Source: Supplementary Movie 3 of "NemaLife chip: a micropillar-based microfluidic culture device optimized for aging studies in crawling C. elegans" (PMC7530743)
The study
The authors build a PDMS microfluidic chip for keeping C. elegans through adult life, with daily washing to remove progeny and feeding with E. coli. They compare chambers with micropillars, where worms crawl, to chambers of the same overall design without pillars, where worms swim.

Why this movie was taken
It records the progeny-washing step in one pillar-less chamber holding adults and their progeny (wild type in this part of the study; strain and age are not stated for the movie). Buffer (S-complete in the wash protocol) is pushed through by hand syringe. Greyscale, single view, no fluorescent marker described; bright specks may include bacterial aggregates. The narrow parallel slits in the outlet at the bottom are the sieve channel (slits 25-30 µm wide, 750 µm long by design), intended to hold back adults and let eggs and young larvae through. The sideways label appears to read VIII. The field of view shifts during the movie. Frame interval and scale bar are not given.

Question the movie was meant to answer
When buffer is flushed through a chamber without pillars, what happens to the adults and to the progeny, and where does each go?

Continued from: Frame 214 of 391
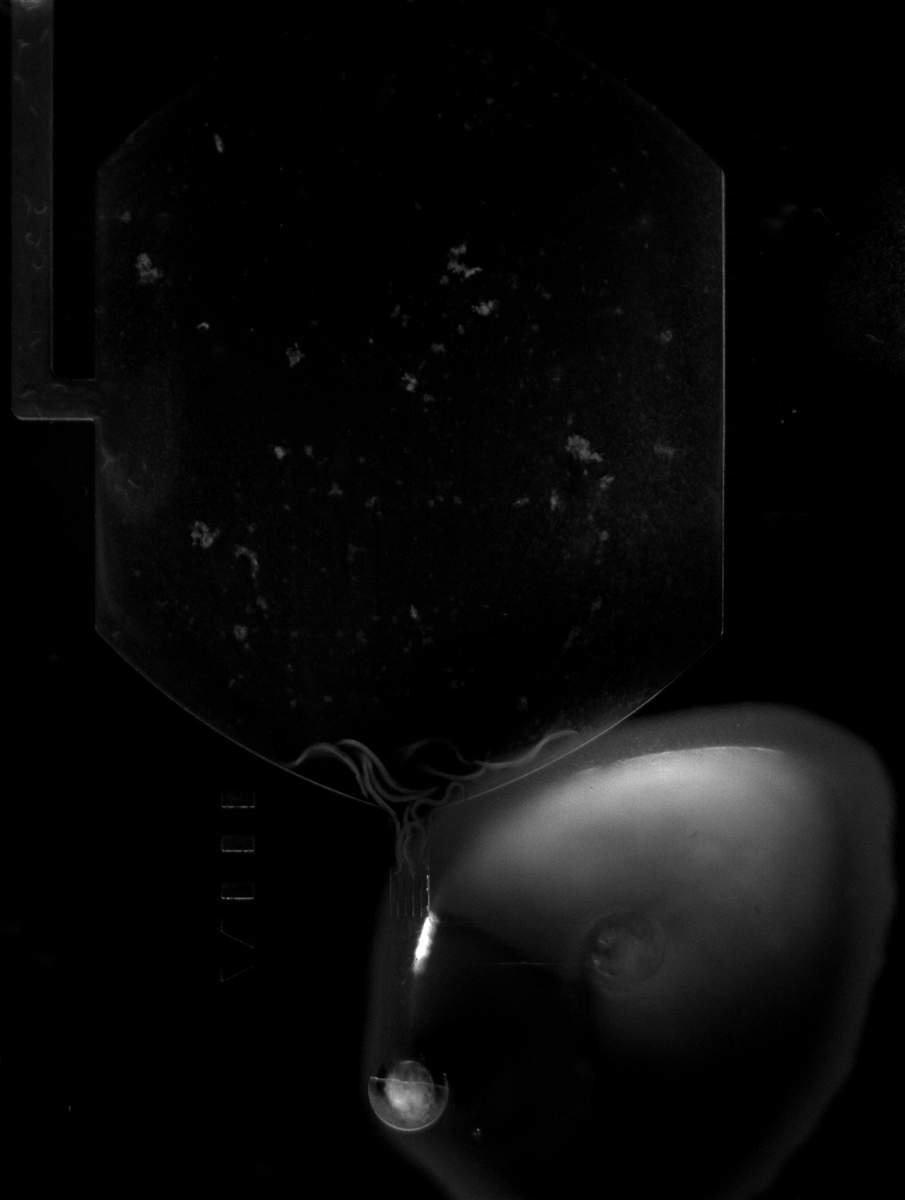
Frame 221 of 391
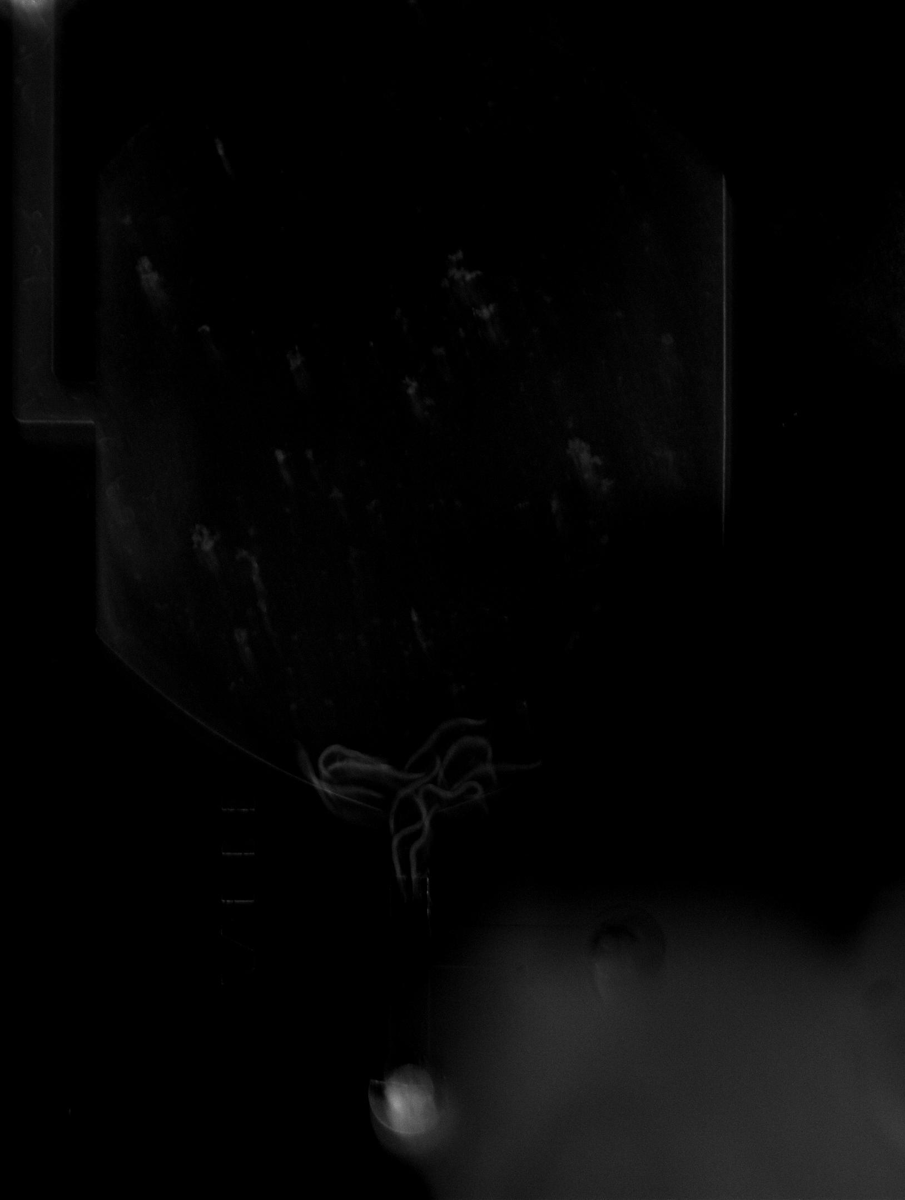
The adults are drawing more of their length back out of the outlet neck, which fits a further fall in the flow pressing them onto the sieve. The bunched strands open until only a few separate, wavy stretches still reach toward the slits, while the rest of the tangle curls into broad loops at the chamber mouth. One end reaching along the right wall bends back toward the group, and those on the left go from flat waves to tight curls. With slack, the worms can probably turn their body bends into withdrawal, though recoil of the fluid could help lift them. They have not dispersed, and none is seen beyond the slits, although that area is now dim.

Before the view jolts, the larvae inside the left wall change shape and drift farther from the side-channel mouth with the spreading haze, and those in the channel creep after them. The return flow is therefore weak but not finished.

The tails on the food clumps do not signal renewed flushing: they run parallel rather than toward the outlet, and the ports smear too, so the chip or camera probably moved. Outside, the pool turns uniformly dull, then vanishes near the neck, perhaps blotted away or shadowed.

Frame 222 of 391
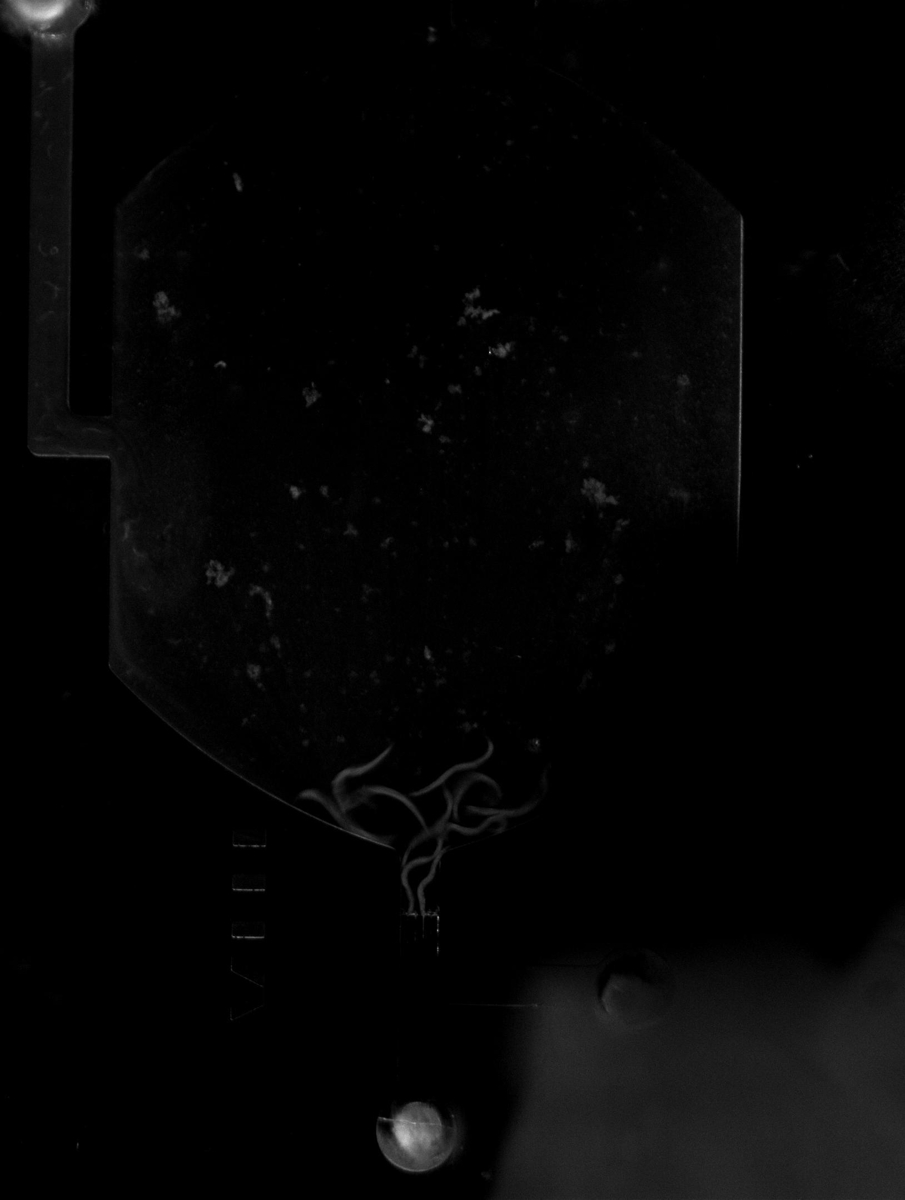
The adults keep bending in slackened fluid, but at least two still reach down to the sieve. Free ends that lay sideways now lift into the chamber on both sides, and the tight curl on the left opens into separate arms. Different bodies bend differently, which favours muscle activity, though fluid recoil could contribute to the shared lift. The two strands in the neck stop at the slit entrances, and no adult can be seen in the slits beyond, so the size barrier still appears to hold.

The attached food clumps have lost their tails and are compact again, supporting chip or camera motion as the cause. In this steadier view, larvae remain in the side channel and others lie in the haze along the left wall below its mouth, where the return flow left them. The wash is therefore incomplete for now. The straight-edged, dull sheet over the outside pool suggests a wipe absorbing effluent.

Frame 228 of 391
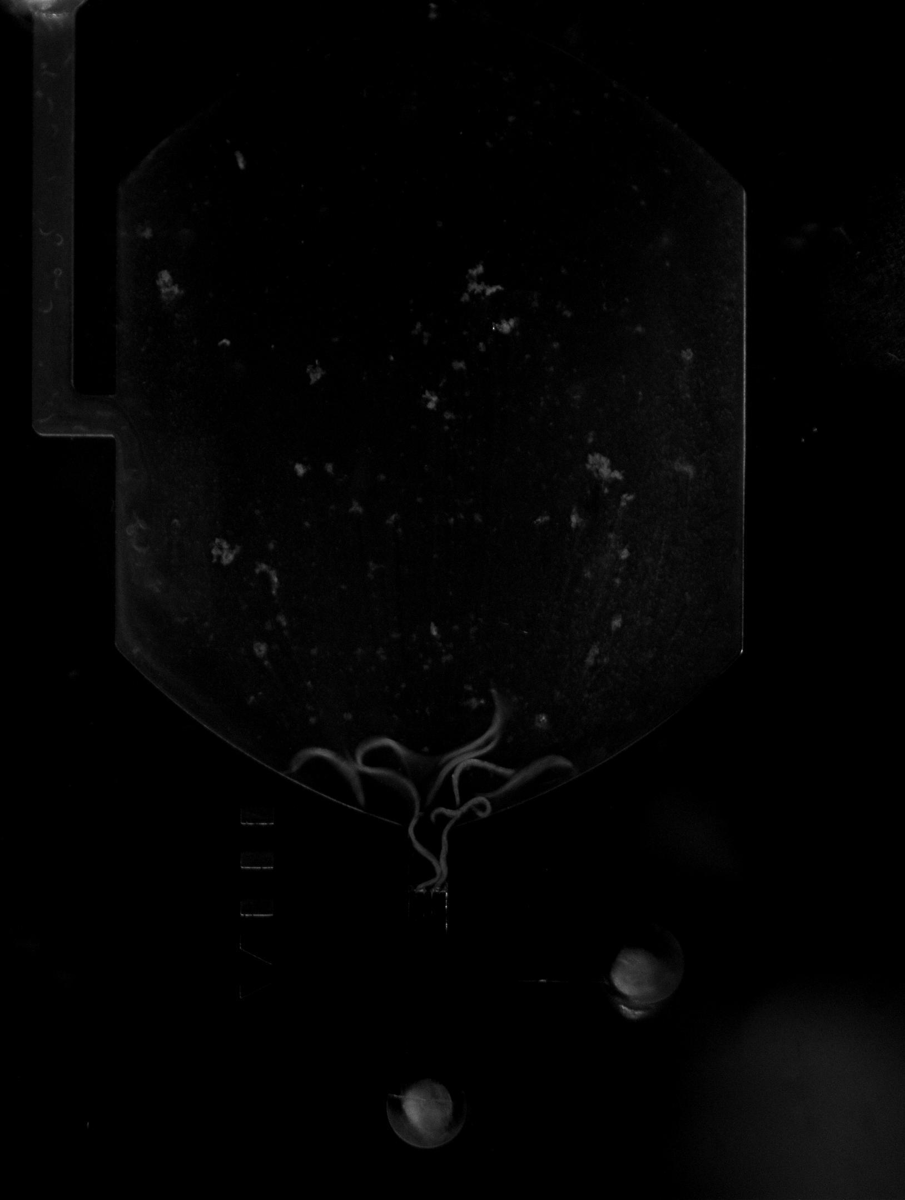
The adults keep thrashing while some stay anchored at the sieve, so a weaker current has not freed them. Free ends sweep to new positions in almost every frame: one rises high into the chamber, arches over, then straightens upward again, while those on the left go from open arms to broad arches. By contrast, the two strands in the neck change slowly and their tips draw together at the slit entrances. Those tips may be lodged there, or held by a weak outflow as the wipe wicks fluid from the ports. No adult is seen beyond the sieve.

The haze below the side-channel mouth spreads little, as expected in nearly still fluid. Several larvae within it curl and straighten close to the left wall, and others in the channel creep on toward the chamber, so a faint return flow or their own swimming continues.

As the wipe withdraws, the ports stand apart with the pool gone, so effluent was blotted away. The lower right chamber reappears, still hazy, so its darkness was shadow, not clearance.

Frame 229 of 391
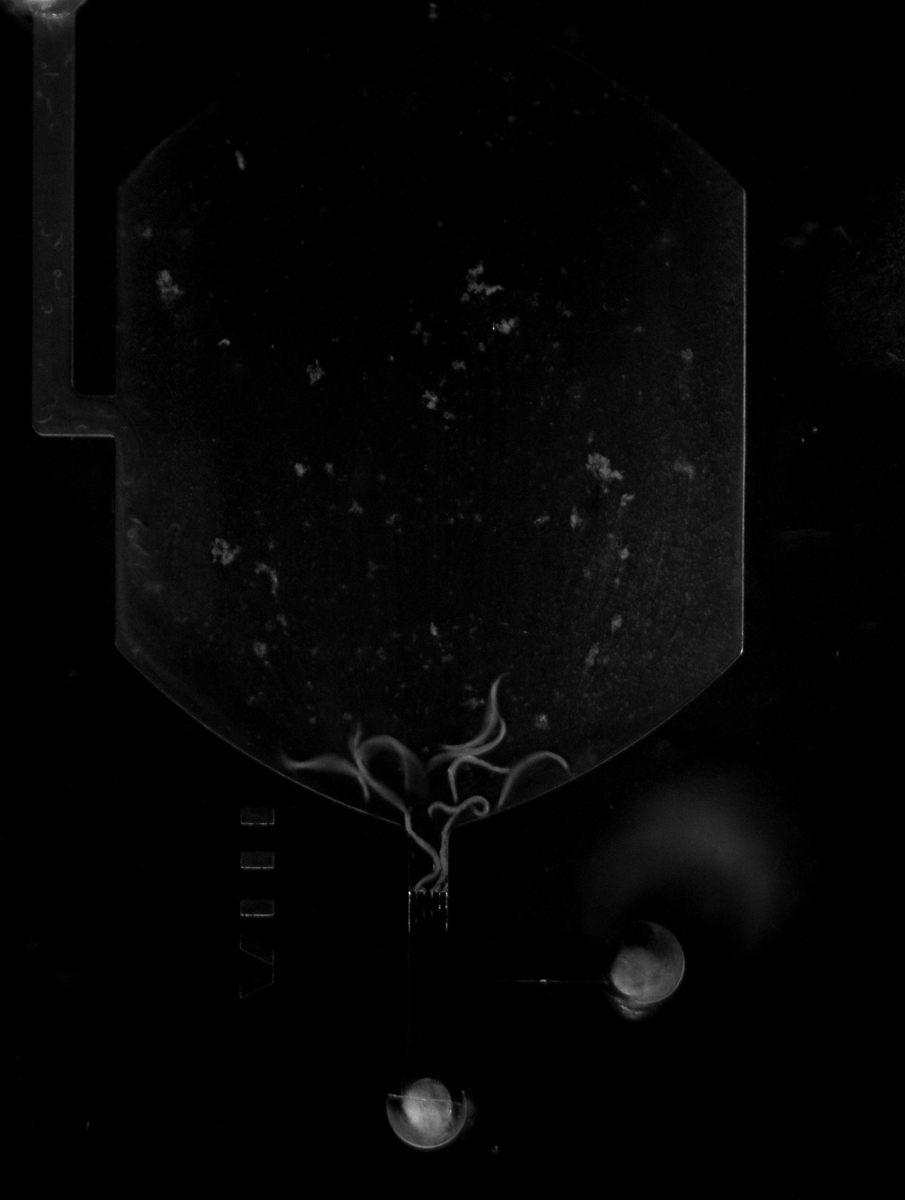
The adults keep bending in nearly still fluid, and the sieve still holds the deepest of them. Over this single step the free ends change shape independently: on the left, one arch flattens into a low wave along the wall, while an end by the right wall bows into a higher arch and the raised central end barely moves. A shared current would shift them together, so this again favours muscle activity. The strands in the neck hardly change and still meet the slit entrances, so those bodies remain lodged or lightly held there.

The slit walls are lit again, and no adult body is visible between them. This strengthens the evidence for size exclusion, which the earlier dimness had limited. The larvae along the left wall alter their curves without moving far, and those in the side channel stay roughly in place, so they are alive and not being flushed. As the shadow lifts, a soft, curved glow shows around the side port, probably a low drop or film of effluent left after wiping rather than fresh outflow.

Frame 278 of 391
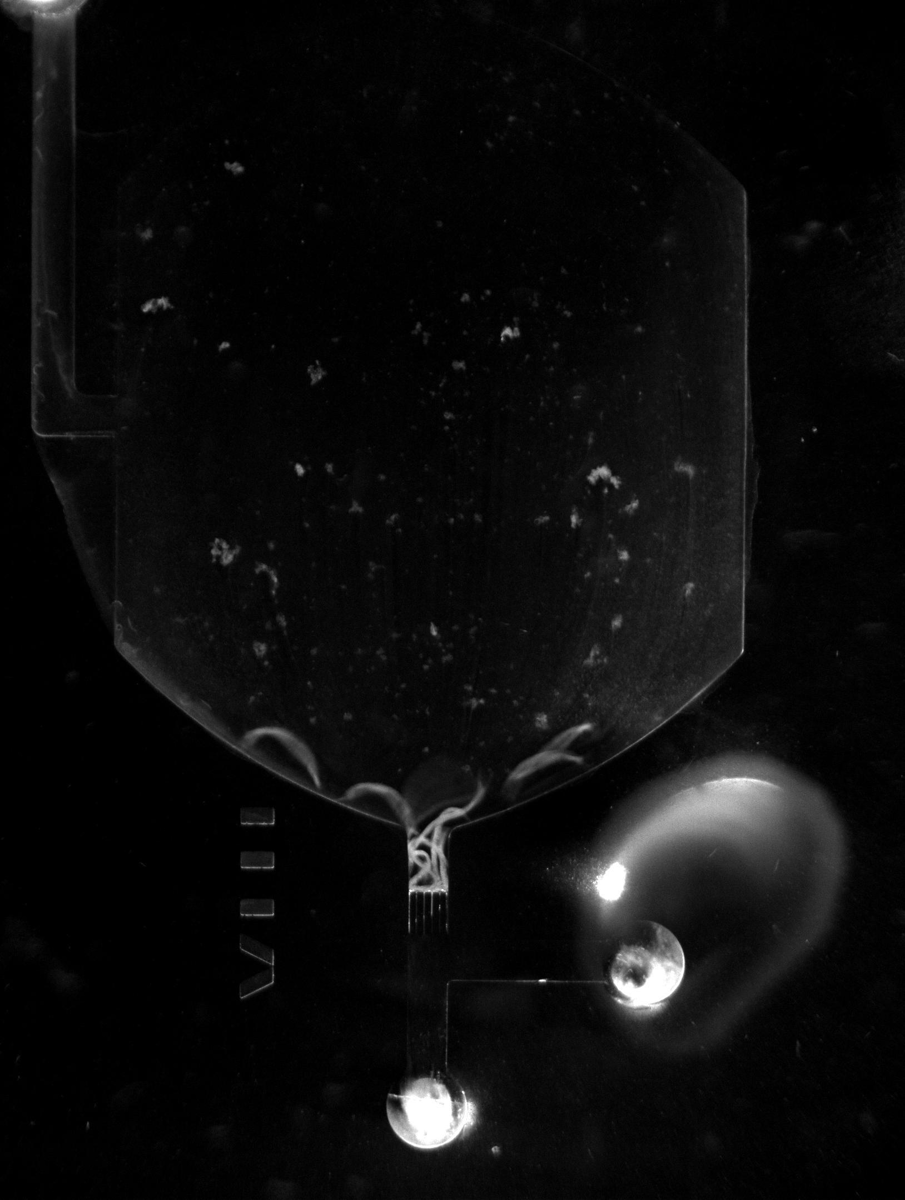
The adults first swim out of the tangle, then a second flush drags some of them back onto the sieve. In the slack fluid, several separate into whole, bending bodies that work outward along both walls, while the two in the neck stay anchored, so only those few were still held. The larvae left inside the chamber meanwhile bend and gather along the left wall.

Then food near the midline streaks downstream, one large clump is torn away, and adults at the chamber mouth are quickly packed into tight folds above the slits. Four or so remain near the sloping side walls, probably in slower flow, so position again decides who is caught first. No adult appears beyond the sieve.

The larvae part in two directions. Those in the side channel reverse and are driven back up toward its port, exactly as in the first flush. Those along the left wall slide down it, and several are caught curling at the lower corner of the chamber, while others may have gone on toward the outlet. The gap outside the left wall fills again, so pressure is once more straining the soft PDMS. The effluent film around the side port enlarges into a bright-edged pool, but passage of larvae through the slits is not resolved.

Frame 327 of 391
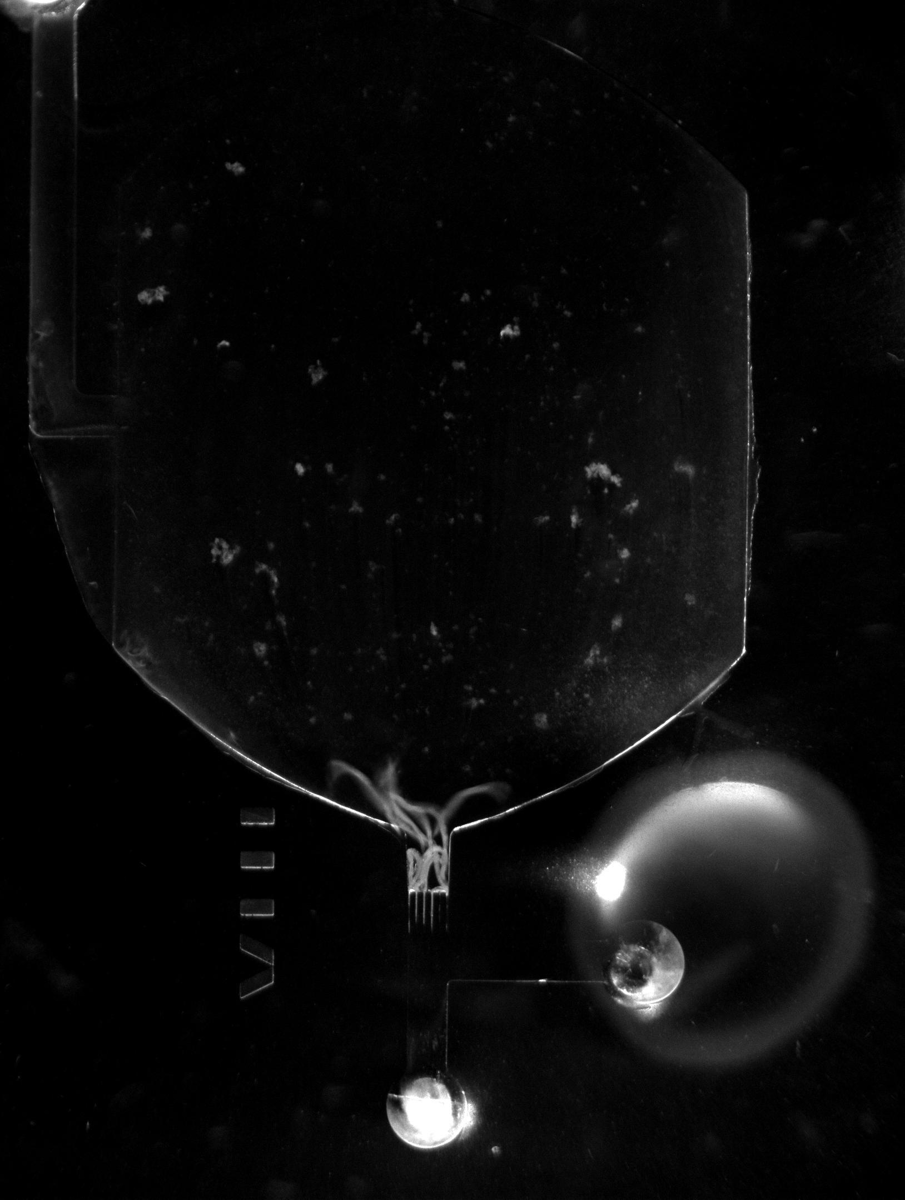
The second flush finishes recapturing the adults: those outside the neck are drawn in from both sloping walls, and their swimming again fails to hold position. The right-hand pair reaches the tangle first, while the last left-hand straggler keeps bending beside its wall much longer before joining it. Distance from the outlet and local flow speed, rather than swimming effort, probably set this order.

Inside the neck, crossed loops rearrange into narrow, side-by-side arches against the slits, as expected if sustained drag folds flexible bodies that are too wide to enter. Their free ends still sweep and splay in different directions, so the adults remain active after repeated compression, and none appears beyond the sieve.

The side-port pool spreads into a rounder drop, more slowly than at first, so fluid is still leaving past the packed bodies. Chamber outlines brighten and double, consistent with pressure still straining the PDMS. Most large food clumps hold.

Several larvae escape this flow. Some are pushed up the side channel and out of view, some collect at its bend, some curl in the lower left corner, and one or two lie in the gap outside the left wall. All are places off the main stream. Larvae are not resolved in the pool.

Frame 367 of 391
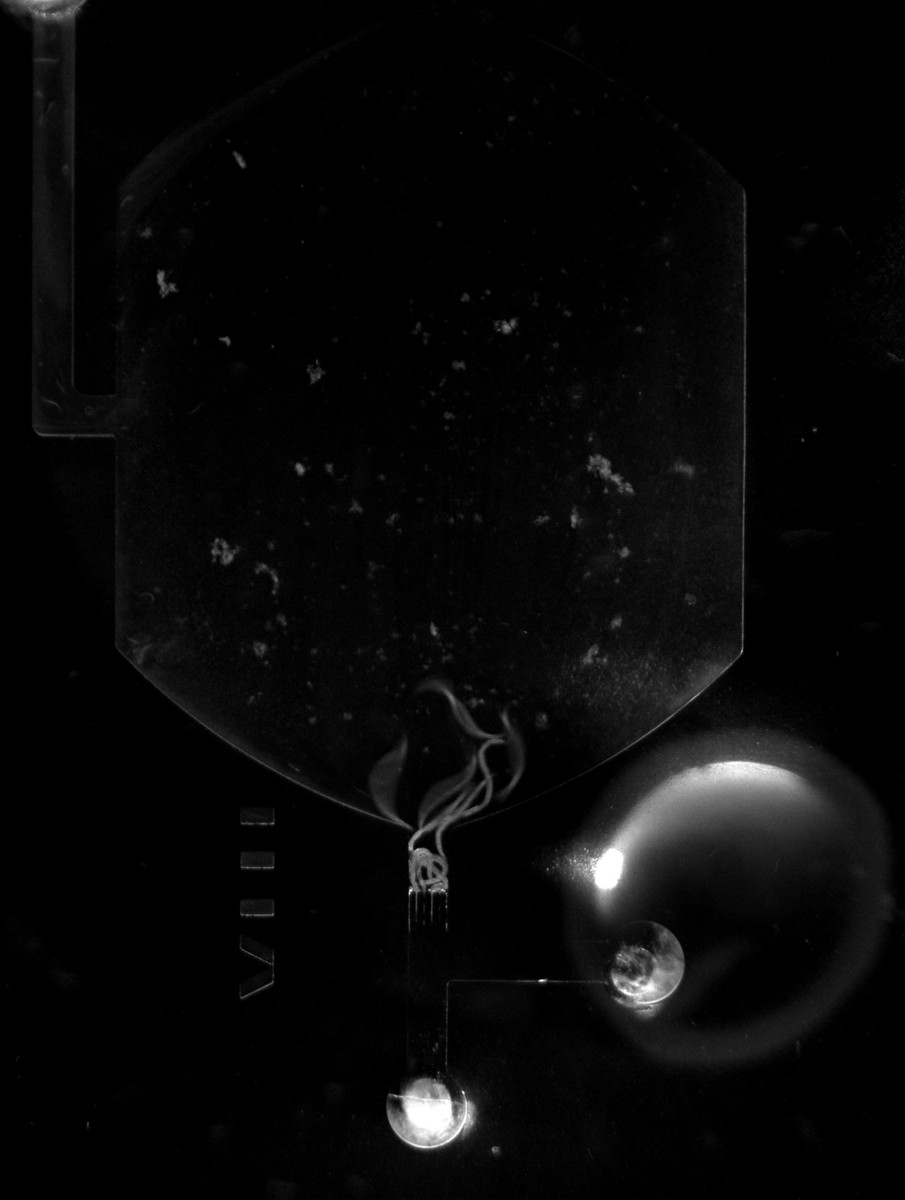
The second flush is subsiding, and the adults regain room to swim while a few stay caught. At first their bodies remain packed against the slits. Then clumps on the left swing round, the bright, doubled chamber outlines collapse, and the effluent pool almost stops growing. Together these changes suggest that syringe pressure fell, drag eased and the strained PDMS relaxed.

The adults respond within the same period: one reaches out along the right wall, then several spread into the chamber, some apparently free of the tangle. They later gather into long, wavy strands above the neck, so their freedom is incomplete. The deepest bodies change from narrow arches to a rounded knot but stay at the slit entrances, probably entangled or lightly lodged. Continued bending in varied directions shows active muscle after two flushes, and no adult has passed the sieve.

The release again sends displaced material back. Cloudy fluid pours down the side channel from its port with larvae in it, and part of it cuts across the gap under the lifted wall and enters along the upper left shoulder of the chamber. One larva follows that short cut and reaches the chamber edge. Others still curl in the lower left corner, so two flushes have not cleared all progeny, even if most have probably left.

